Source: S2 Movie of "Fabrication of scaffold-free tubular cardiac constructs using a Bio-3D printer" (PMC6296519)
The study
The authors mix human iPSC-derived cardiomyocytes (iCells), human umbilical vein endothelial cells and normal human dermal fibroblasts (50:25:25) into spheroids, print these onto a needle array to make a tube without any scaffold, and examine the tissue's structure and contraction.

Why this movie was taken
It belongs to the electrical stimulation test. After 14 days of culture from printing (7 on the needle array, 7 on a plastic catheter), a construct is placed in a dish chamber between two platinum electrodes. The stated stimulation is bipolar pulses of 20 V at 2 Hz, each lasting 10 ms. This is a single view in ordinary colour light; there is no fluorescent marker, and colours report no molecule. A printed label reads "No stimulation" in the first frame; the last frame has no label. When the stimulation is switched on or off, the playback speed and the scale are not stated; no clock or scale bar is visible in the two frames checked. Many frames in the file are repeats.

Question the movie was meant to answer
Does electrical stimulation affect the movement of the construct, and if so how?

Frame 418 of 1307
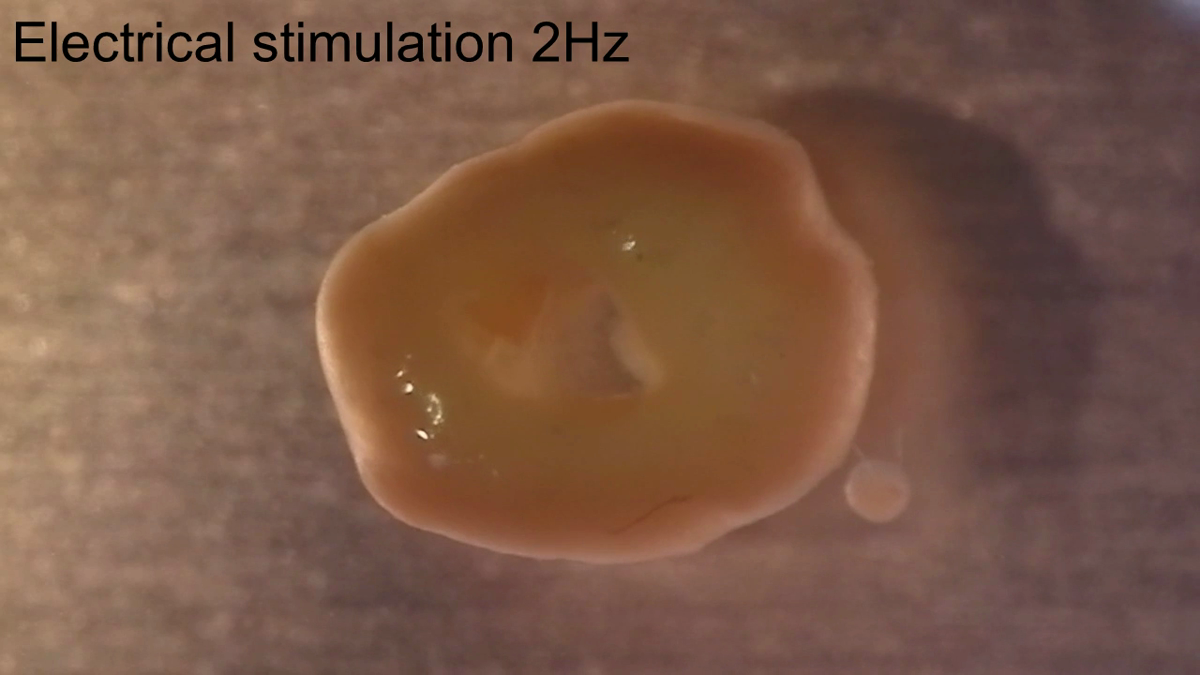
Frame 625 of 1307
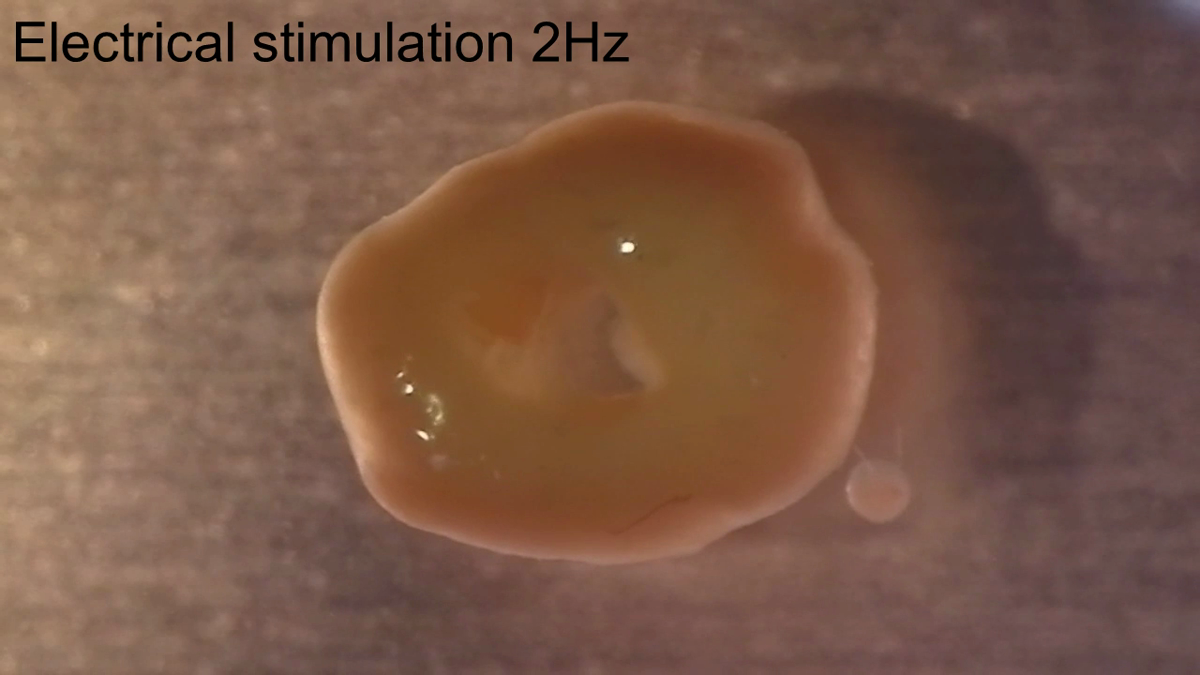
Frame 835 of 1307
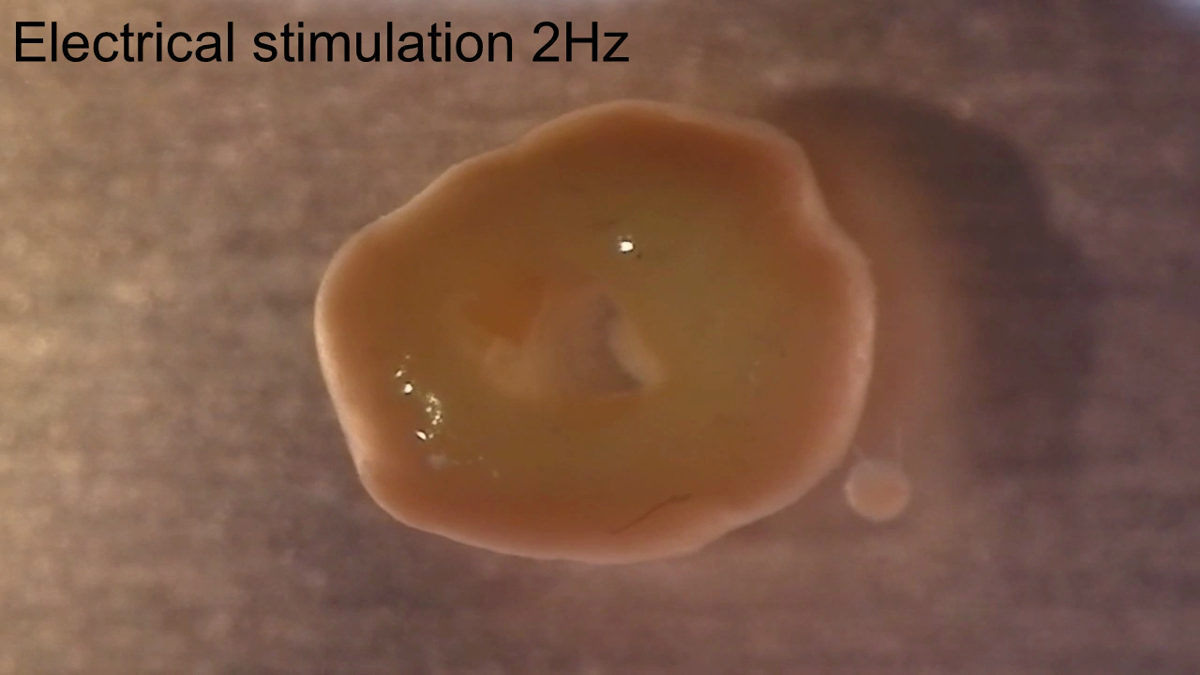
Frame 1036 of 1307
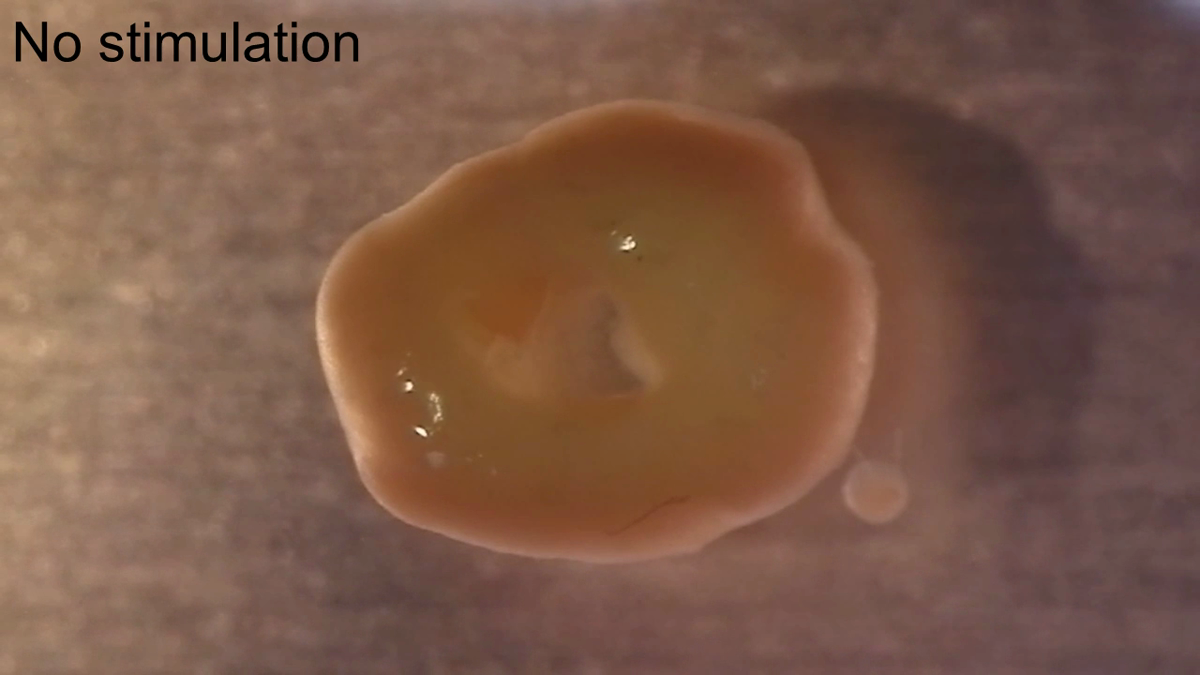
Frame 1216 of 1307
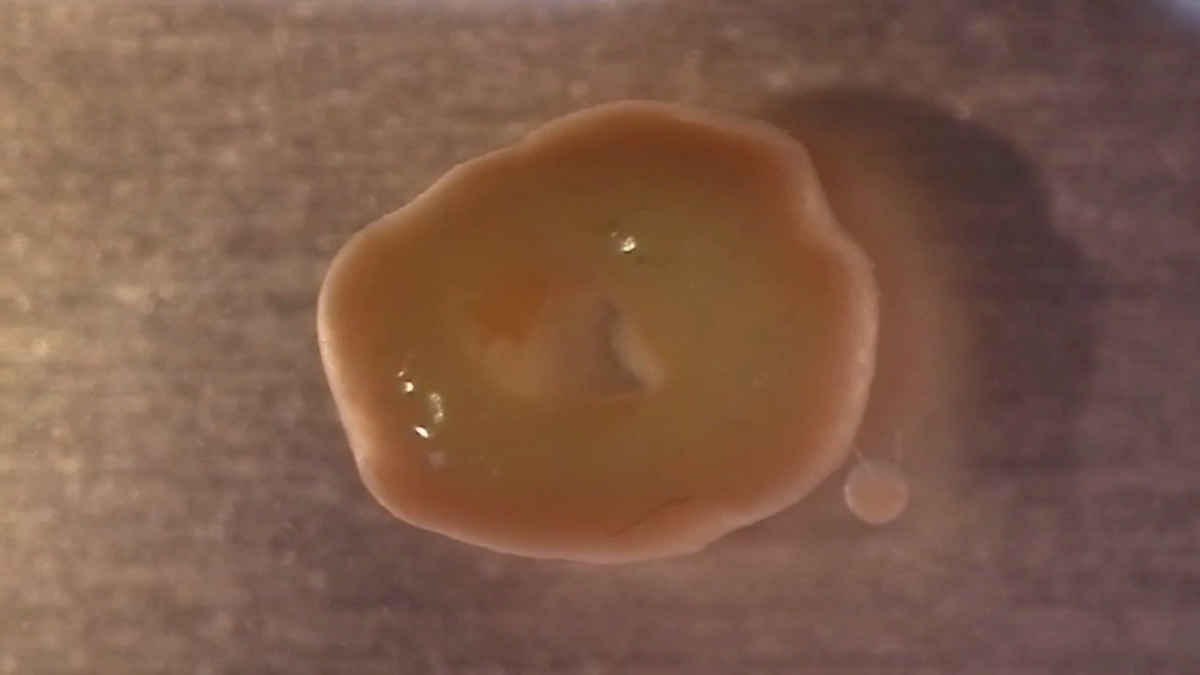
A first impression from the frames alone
The tissue's own pacemaking is suppressed after 2 Hz pacing and has not fully recovered when the view ends. The frames and kymograph show spontaneous beats about every 42 frames before the field. After the last paced beat there is about 165 frames of silence, then an interval of about 105 frames. The third interval is unfinished but already about 49 frames long at frame 1216, so it also exceeds the earlier one. The background mentions no after-effect of stimulation. In other cardiac tissue, overdrive suppression through sodium loading and sodium pump current gives a silence that shortens beat by beat; applying that here is inference. A direct effect of 20 V pulses on membranes, electrode products or a change in the medium could also slow pacemaking. Two complete intervals do not define a recovery curve. If the excess interval halves each time, the next beat would fall roughly 70 to 80 frames after the one near frame 1170.

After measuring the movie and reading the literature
Printed heart tissue pauses after being paced
In one recording of one printed human heart-tissue ring, 20 seconds of pacing at twice a second was followed by waits of 5.5 and then 3.5 seconds between its own beats instead of the usual 1.4, a temporary slowing that the authors already report.

This is one construct and one pacing train, and what causes the pause is untested: there is no non-capturing control, repeat, or measure of sodium or voltage.

What is seen is clear. Before stimulation the ring contracts every 42.5 +/- 1.3 frames. Under the 2 Hz label it contracts every 14.9 frames, which puts playback near 30 frames per second if the stated rate is right. After the last paced contraction (onset 899) the next come at 1064 and 1170: 165 and 105 frames, about 5.5 and 3.5 s against a usual 1.4 s. Both complete intervals exceed all six earlier ones. A matched filter that recovers artificial beats of 15% size finds none of that size in the silence. The third interval is cut off at about 46 frames, when the picture goes black; it only just exceeds the longest earlier interval, so incomplete recovery rests mainly on the 105-frame interval. The unstimulated S1 movie shows no such pauses, at an earlier stage.

The first reader's observation therefore stands, but it is not new. The paper says the rate temporarily fell to 2 beats per 10 s after stimulation, and Fig 10C plots the same pauses. One point remains: text and abstract say the rate returned to its original value, yet movie and plotted trace both end before that is visible. The authors may have watched longer.

The likeliest explanation is overdrive suppression, the lengthening of the first spontaneous cycle after rapid pacing. It is described in control guinea pig hearts, and a sodium-loading and pump-current account is given elsewhere. Capture at nearly three times the intrinsic rate and a shorter second pause fit it; the pump is inference. The main rival is a direct effect of the field or electrode products. It deserves weight because Methods call the pulses bipolar whereas Fig 3 draws one-sided pulses and a series diode. Cooling is unlikely, as it would not begin at the last pulse and then reverse.

Some measurements do not line up. The recovery beats look stronger in one readout, slightly or partly so in two, and unchanged in the satellite body, so their size is undecided. The first beat of the paced stretch comes just before the label and may be spontaneous.

The excess interval roughly halves, from 122 to 63 frames, but two values define no recovery curve, and the next predicted beat, near frame 1244, lies beyond the last image. A useful test would film for minutes and compare capturing with non-capturing pulses. Interest is low: real, already reported and plotted, with a familiar likely explanation.

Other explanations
1) Direct field or electrode effect of 20 V, 10 ms pulses (membrane poration, Pt products, local pH), about 18%. For: Methods say bipolar, but Fig 3A draws one-sided pulses with fixed + and - rods and Fig 3B a series diode, so the pulses may have been one-directional (inference). No non-capturing control. Against, weakly: contraction persists through the train, beats are not smaller afterwards, the interval already shortens. A short-lived field effect could do the same. 2) Cooling or medium change, about 3%. For: same-group constructs beat 3 per 10 s at 27 C versus 7 at 37 C. Against: steady rate before pacing, abrupt onset at pacing end, then shortening. 3) Chance irregularity, about 3%. Against: 6 of 6 pre-pacing intervals within 41.5-45.0 frames; S1 regular. 4) Cut or frozen frames, about 1%. Against: frames keep changing, no position jump at the label change, Fig 10C has the same timing. A cut cannot be wholly excluded from pixels. 5) Electrical activity without contraction: untestable in this view; nothing above about 5% of a beat in left edge or PC1.

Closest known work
Nearest: PMC6296519 (source, opened): same event stated and plotted; mechanism absent. PMC4332283 (opened): recovery cycle lengthens after 15 s of rapid pacing in control guinea pig hearts, named overdrive suppression; same kind of event, different tissue, one recovery beat analysed. PMC8178324 (opened): states the Na-K pump account but studies cluster synchronisation; no post-pacing pause in passages read. PMC7265390 (opened): same group, 1 and 2 Hz pacing, capture and movement reported; no post-pacing pause in passages read. PMC8973792, PMC6337610, PMC10255768, PMC5072719 (opened): no match for overdrive. PMC5644063 (opened): no relevant passage. Left as new: only the interval values and the note that full recovery is not on record.

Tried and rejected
Specular-spot mean brightness was useless for timing. Satellite-body trace misses or doubles some paced beats; used only as a cross-check. Stronger recovery beats: PC1 clearly, left edge slightly, bottom edge one of two, satellite body no; left open, not claimed. Wobbles near 1027 and 1110-1140: rejected as beats by the matched filter; cause unknown. PC1 shift at frame 1216 comes with a background change and no left-edge or satellite motion, so not counted as a beat. First script and two later ones stopped on errors and were rerun. Nine searches found no report of this pause in human iPSC-derived tissue other than the source; that is not proof of absence.

